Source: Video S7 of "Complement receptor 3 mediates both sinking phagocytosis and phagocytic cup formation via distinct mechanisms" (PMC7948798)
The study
The authors isolate resident peritoneal macrophages from wild-type and knockout mice, present them with human red blood cells coated (opsonized) with antibody and/or complement, and film single encounters in 3D by spinning disk confocal microscopy to examine the roles of Fcγ receptors, complement receptors and their signalling partners.

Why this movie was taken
It tests the tyrosine kinase Syk, a signal transducer for Fcγ receptors. The macrophages come from a mouse with myeloid-restricted conditional deletion of Syk (Syk cKO). The targets are human red blood cells coated with mouse IgG only, without added complement. Green: macrophages, surface-labelled with Alexa Fluor 488 anti-F4/80 antibody. Red: red blood cell membranes, stained with CellMask Orange. Single panel: 3D reconstructions from 40 two-channel z-stacks, one every 15 s (about 10 min in all). No clock is printed; a grid gives scale, with its unit in small print at bottom right (about 6 µm, hard to read).

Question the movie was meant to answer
How do macrophages lacking Syk behave towards IgG-coated red blood cells that they meet, and what becomes of those red blood cells over time?

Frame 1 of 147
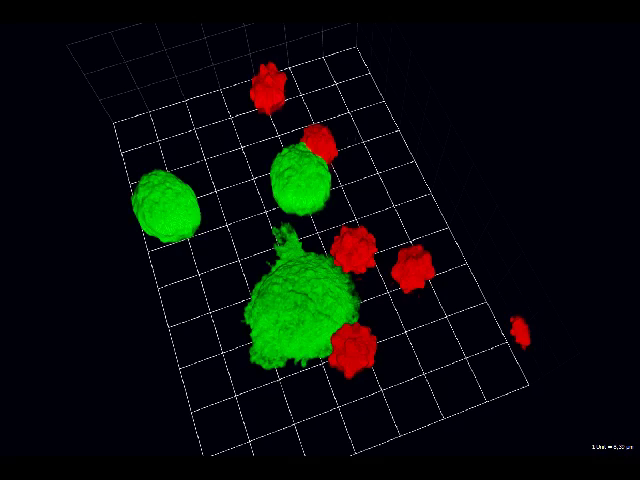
These Syk-deficient peritoneal macrophages already have IgG-coated red cells at their surface, but no red cell is visibly enclosed yet. F4/80 labelling outlines three macrophages: a large, spread one with ruffled edges and a protrusion, and two smaller, rounded, smoother ones. CellMask marks the human red cells. Two meet the large macrophage: the lower along a broad face, the upper, near the protrusion, only at one corner, with a gap still open beneath it. A third is pressed against a rounded macrophage; the others lie free. Most are knobbly, crenated echinocytes, including free ones, so the spikes are not caused by macrophage contact. The red cell on the rounded macrophage looks smoother, perhaps flattened by adhesion or partly hidden.

In wild-type macrophages, IgG on the target engages Fcγ receptors, Src-family kinases phosphorylate their ITAM motifs, and Syk docks there. Syk then acts through Vav, PLCγ and PI3K to activate Rac1 and Cdc42, so that actin pushes membrane around the target [PMC12872395], typically within minutes. Receptor binding itself should not need Syk, so this experiment can separate capture from engulfment. With no complement added, complement-driven sinking should contribute little.

The contacts could be Fcγ receptor tethering or chance proximity. What to watch is whether they persist, and whether F4/80-labelled membrane climbs around the red cells.

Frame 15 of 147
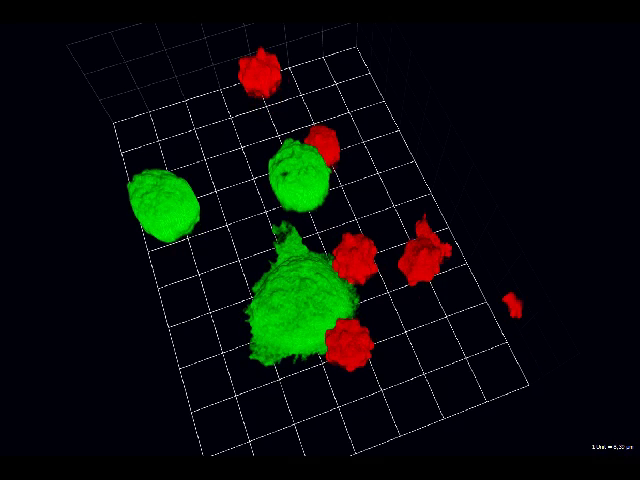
In roughly the first minute the Syk-deficient macrophages consolidate their hold on the red cells but do not start engulfing them. In the first 15 seconds the upper red cell on the large macrophage moves about a micrometre along and onto the flank, so that a corner contact becomes a broad one; it then stays almost still. The lower red cell also edges in by less than a micrometre, while the free red cells drift and turn. This looks like the last step of a capture: probably Fcγ receptors bind more IgG as the contact widens, which should not require Syk, although the red cell could have rolled in by chance before it stuck.

No F4/80-labelled cup climbs around any target. The rounded macrophage raises a small bump beside its red cell, but this does not wrap the target. The large macrophage draws in a few marginal ruffles and sends nothing forward, so contact has not visibly triggered a directed protrusion.

One free red cell gains a ragged extension that first appears as separate pieces. It touches no macrophage, so this is not macrophage nibbling; probably a second red cell is settling partly into the imaged volume, although shed membrane is possible.

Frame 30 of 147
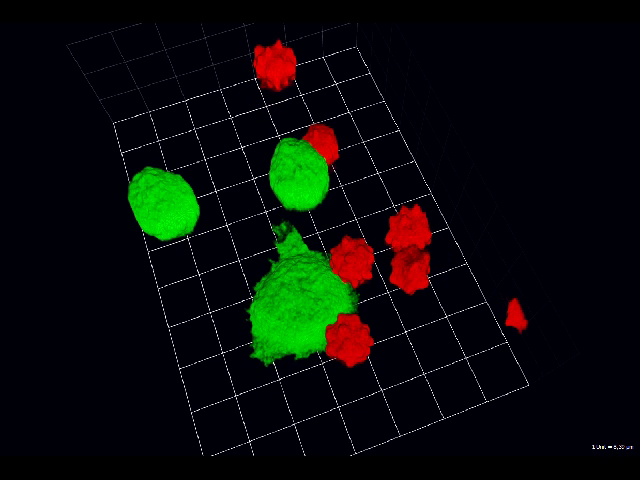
By about two minutes, the Syk-deficient macrophages still hold their three red cells without engulfing any of them. The bump on the rounded macrophage sinks back and the cell becomes a smoother oval, so it was probably passing membrane activity rather than the start of a cup. Both red cells on the large macrophage shift by a micrometre or less yet stay attached, while its ruffled edge and protrusion barely change. Continued attachment without a cup fits Fcγ receptors still binding IgG but failing, without Syk, to drive local actin growth. It is still early, and slow uptake remains possible.

The ragged extension has filled out into a complete, spiky red cell beside the first. This supports a second cell settling into the imaged volume and makes shed membrane unlikely. The two free red cells touch or nearly touch; this could be chance, or IgG bridging them, and no macrophage is involved.

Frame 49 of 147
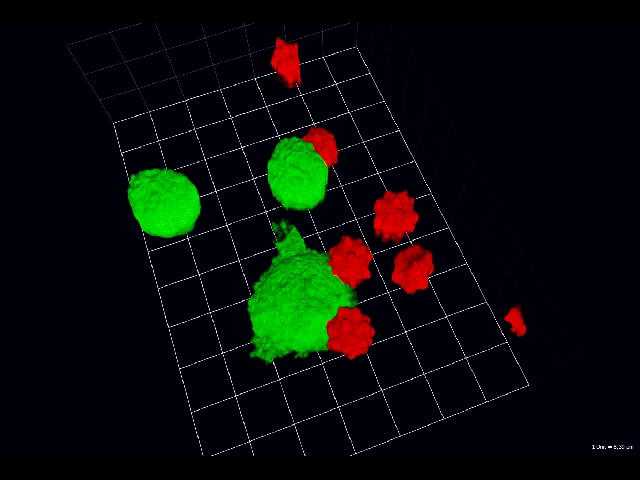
At just over three minutes, the Syk-deficient macrophages still hold all three red cells at the surface, and no F4/80-labelled cup advances over any of them. A thin rim of F4/80 and CellMask overlap, present from the start on the rounded macrophage, now also lines the upper contact on the large one, which fits closer membrane apposition, though optical blur could add to it. The rounded macrophage comes to hide slightly more of its red cell, whose exposed area falls by about a tenth, against a few per cent for the other two; this is too little for a cup and could be a small tilt of the pair. That red cell also shows a few knobs, making strong flattening by adhesion less likely. The lower red cell on the large macrophage slides about a micrometre along its flank without detaching, so the tether holds yet allows movement.

The two free red cells separate, so their earlier contact was probably chance or weak rather than firm IgG bridging. The attached cells outlast that encounter, favouring tethering to the macrophages. The narrowing red cell beyond the rounded macrophage touches no macrophage; it is probably turning or drifting out of the imaged volume, not being consumed.

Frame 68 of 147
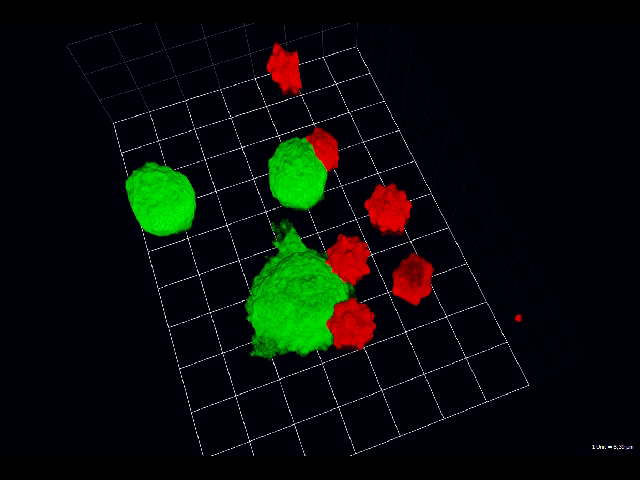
By about four and a half minutes, the Syk-deficient macrophages still hold the same three red cells without engulfing them. The lower red cell on the large macrophage slides roughly a micrometre along its flank, toward its attached neighbour, yet both keep their exposed, knobbly faces clear of F4/80-labelled membrane. The red cell on the rounded macrophage meets it along a slightly longer, straighter border, perhaps from closer adhesion or a small rotation. Slightly more of this red cell is exposed than at three minutes, so the macrophage has not gone on covering it.

The macrophage with no target stays a slightly tilted oval and shifts by well under a micrometre. The large macrophage bulges a little along the flank away from its red cells, so its surface still moves, but not at the contacts. The deficit therefore looks more like a failure to link IgG binding to local engulfment than general paralysis, though such small movements are weak evidence.

One free red cell keeps a hollow face in view, probably its remaining dimple. The distant red fragment dwindles to a dot far from any macrophage, probably as a cell leaves the imaged volume. The red cell beyond the rounded macrophage broadens again, supporting turning or drift.

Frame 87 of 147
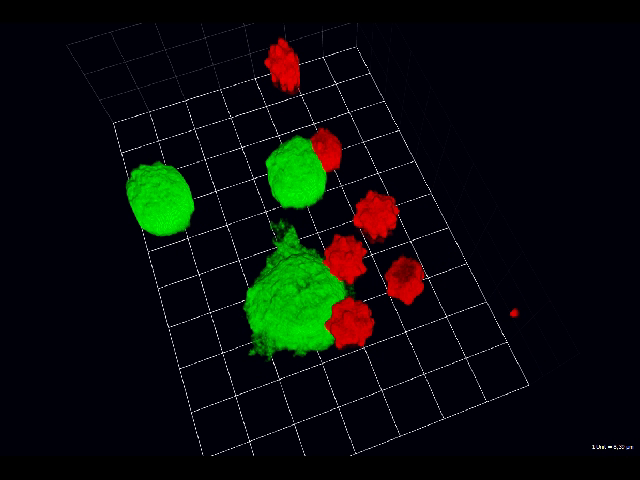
Nearly six minutes in, the Syk-deficient macrophages still hold the same three red cells without engulfing any of them. The two free red cells nearby drift roughly one to two micrometres towards the large macrophage without reaching it, whereas the two attached to it barely move. That contrast argues that the attached cells are tethered, most likely through Fcγ receptors binding IgG, rather than merely resting alongside. The earlier sliding along the flank has paused, perhaps because more bonds have formed, though the movie cannot show this.

Both red cells on the large macrophage keep their outward faces exposed, and the one on the rounded macrophage keeps a nearly straight border with no F4/80-labelled lip rising around it. The large macrophage's protrusion broadens slightly at its base, so modest surface remodelling continues away from the targets. Slow uptake remains possible, but the longer these contacts stay open, the better they fit a block between receptor binding and cup formation.

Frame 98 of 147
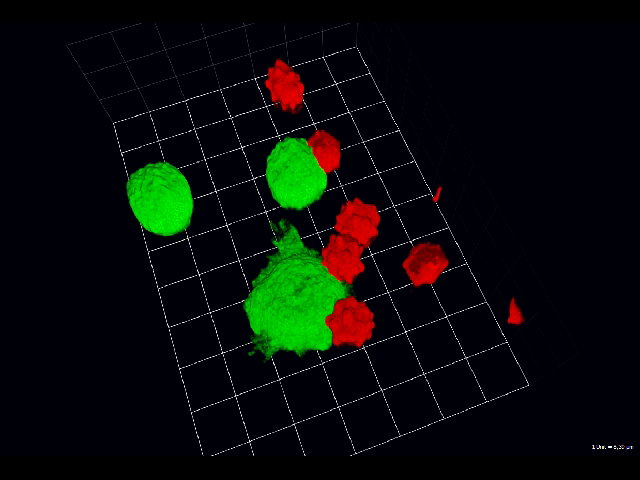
At just over six and a half minutes, the Syk-deficient macrophages still hold the same three red cells without engulfing them. One free red cell drifts about three micrometres, mostly late in this interval, until it touches or overlaps in projection the upper red cell on the large macrophage. That held cell shifts only slightly. The newcomer's contact is with a red cell, not visibly with F4/80-labelled membrane, so it does not count as a fourth capture; IgG bridging or chance could explain it.

Its former neighbour turns and moves away from the macrophage, so drift has no common inward direction and the macrophages are probably not drawing targets in. The red cell beyond the rounded macrophage also approaches, but stays separate. The distant dot enlarges again, so red cell material is re-entering the imaged volume there.

The macrophages send no F4/80-labelled lip over their targets, strengthening the view that binding holds while cup formation fails.

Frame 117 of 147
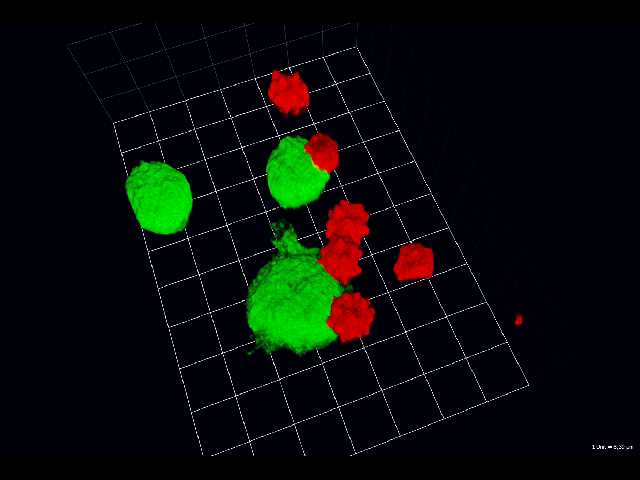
At about seven and three-quarter minutes, the Syk-deficient macrophages still hold their three red cells and have engulfed none. The closest thing to a response is on the rounded macrophage. From about seven minutes its nearly straight border with the red cell becomes notched, with a brighter F4/80–CellMask overlap and a small macrophage shoulder at one end. Meanwhile the red cell turns a darker, hollow face into view, and its exposed area hardly changes. That favours a rotation or slight indentation of the contact, though closer adhesion is possible; it is not a closing cup.

On the large macrophage the lower red cell, which had paused, slides again by nearly a micrometre toward its attached neighbour, so the tether still allows movement. The margin beside it draws in slightly and the protrusion thins, so the surface remodels without advancing over the targets.

The newcomer stays against the upper held red cell for over a minute and swings into line with it. That makes red cell–red cell adhesion, perhaps IgG bridging, likelier than a passing overlap. The other free red cell turns and drifts back inward, consistent with undirected motion.

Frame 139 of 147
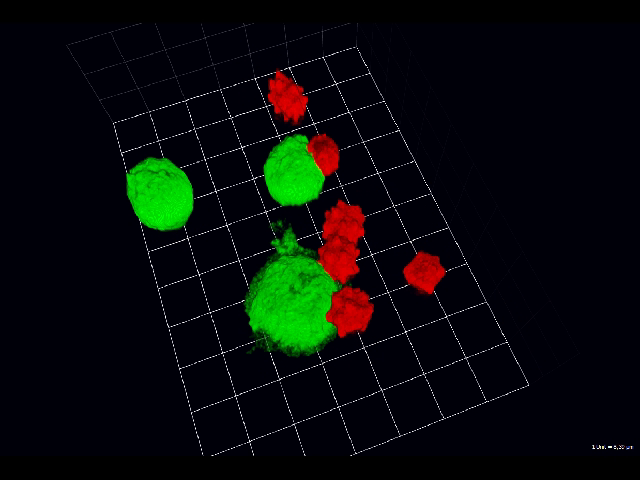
At just over nine minutes, the Syk-deficient macrophages still hold their three red cells outside and have engulfed none. The rounded macrophage gave the nearest thing to a response, but it does not progress: its small shoulder flattens and the notched border straightens again, while the red cell's outer face stays uncovered. This makes an early cup unlikely and favours adjustment of the contact or slight rotation of the pair.

The lower red cell on the large macrophage shifts by about a micrometre or less and sits in a shallow concavity of the margin, yet no F4/80-labelled lip rises past it. Fcγ receptor binding probably supplies this lasting grip, while loss of Syk leaves it uncoupled from directed actin growth.

The newcomer stays joined to the upper held red cell, so their adhesion now looks fairly stable, perhaps through IgG bridging. The unattached red cell turns and drifts outward by about two micrometres, underlining how firmly the others are tethered.

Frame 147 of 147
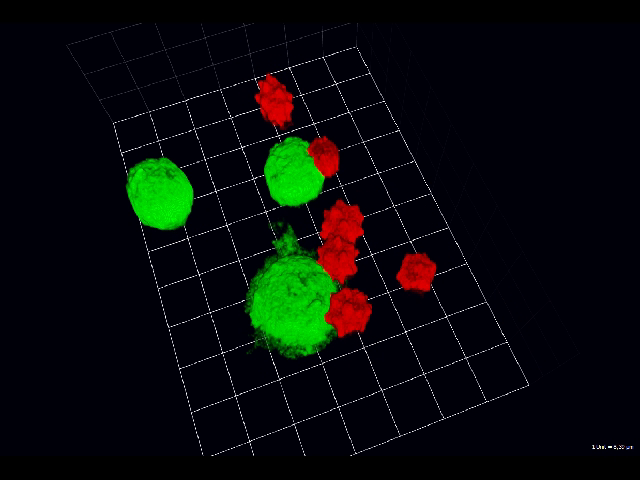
The film ends at nearly ten minutes with the Syk-deficient macrophages still holding their original three red cells and engulfing none. Over this last half minute the held cells shift by well under a micrometre, while the two unattached ones move roughly one to two micrometres. Over the whole film the unattached cells' steps do not agree in direction, so they probably jostle independently rather than follow a flow; the held ones move several times less at each step, which supports real tethering. The newcomer also stays put, but through its red cell partner.

No F4/80-labelled lip has closed over any target. Held and free red cells have both come to look slightly smaller, probably as CellMask fades, so nibbling is not evident. The two held by the large macrophage also keep their knobs, whereas in wild-type films from this study the target turns smooth and round as a cup takes it. Fcγ receptors probably still bind IgG, while without Syk the signal does not reach the actin machinery that builds a cup. Two macrophages filmed for ten minutes, with no wild-type or IgG-free control in this film, cannot exclude slower uptake or prove which receptor holds on.

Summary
Wild-type macrophages normally convert IgG binding by Fcγ receptors into engulfment: Syk docks on phosphorylated ITAM motifs and promotes the actin growth that builds a phagocytic cup [PMC12872395]. Here, Syk-deficient macrophages keep hold of IgG-coated red cells but never enclose one. At the start, a large spread macrophage touches two red cells and a rounded one touches a third; another rounded macrophage has no target. In the first 15 seconds the upper red cell on the large macrophage goes from a corner contact to a broad one. All three contacts last nearly ten minutes, although the lower red cell on the large macrophage slides along its flank. Free red cells turn and drift several times more per step, so the held ones are probably tethered. At about two minutes a small bump on the rounded macrophage sinks back. At three minutes this cell hides about a tenth more of its target, then exposes it again. From about seven minutes its contact becomes notched with a small shoulder, then straightens by about nine. From about 6.5 minutes a free red cell joins the upper held one and stays. The macrophages' surfaces keep remodelling, but no F4/80-labelled cup closes over a target.

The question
Macrophages lacking Syk hold the IgG-coated red cells they contact but do not engulf them; all three stay outside and largely exposed, and shrink in view no more than free ones do, so there is no sign of nibbling. For these cells over ten minutes the movie answers clearly: frames 1, 30, 87 and 147 show lasting contact without a cup, and frame 117 shows the nearest, unprogressive response. The study's wild-type films make the contrast: once a cup starts it covers an IgG-coated red cell in about a minute, the target turns smooth and round, and a spherical macrophage does this too, so rounded shape does not explain the failure. But that spherical cell waits over three minutes at contact, and another wild-type macrophage leaves at least one touching red cell uneaten for about four, so early delay alone means little. Syk-deficient macrophages in another film do draw in complement-coated red cells, so the block is not on all uptake. For the general role of Syk this film answers only partly: just two macrophages held targets, and two of the three contacts were already broad at the start. A commentary on the study reports that macrophages without Syk no longer ingest IgG-coated red cells [PMC8191298]. The film alone cannot exclude slower uptake or identify the tethering receptor.

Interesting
First, the lower red cell slides several micrometres along the large macrophage without detaching, with a pause near six minutes, ending closer to its neighbour. Bound Fcγ receptors may move laterally, or bonds may break and re-form, although the macrophage also shifts and rounds somewhat. The sliding is clear, its mechanism uncertain. Tracking labelled receptors with and without actin inhibitors, plus Fcγ receptor blockade, would test this.

Second, a free red cell sticks to a held one from about 6.5 minutes onward. IgG bridging could let one captured target recruit another, but adhesion between crenated cells is possible. A wild-type film also shows a pair, both later eaten in turn, so pairing does not depend on losing Syk. I am fairly sure of the association, unsure of the cause. Compare unopsonized cells and Fab-coated cells.

Third, the large macrophage loses much of its ruffled margin and its protrusion thins and dims. The early loss affects bright and faint edge alike, and partly reflects red cells moving over the margin, with some retraction. Late on, the edge mostly turns faint and patchy, and thin margins do the same in the wild-type films, so F4/80 bleaching probably explains that part rather than Syk loss. Confidence is moderate. Film an independent membrane or actin label at lower light, with wild-type and target-free macrophages.

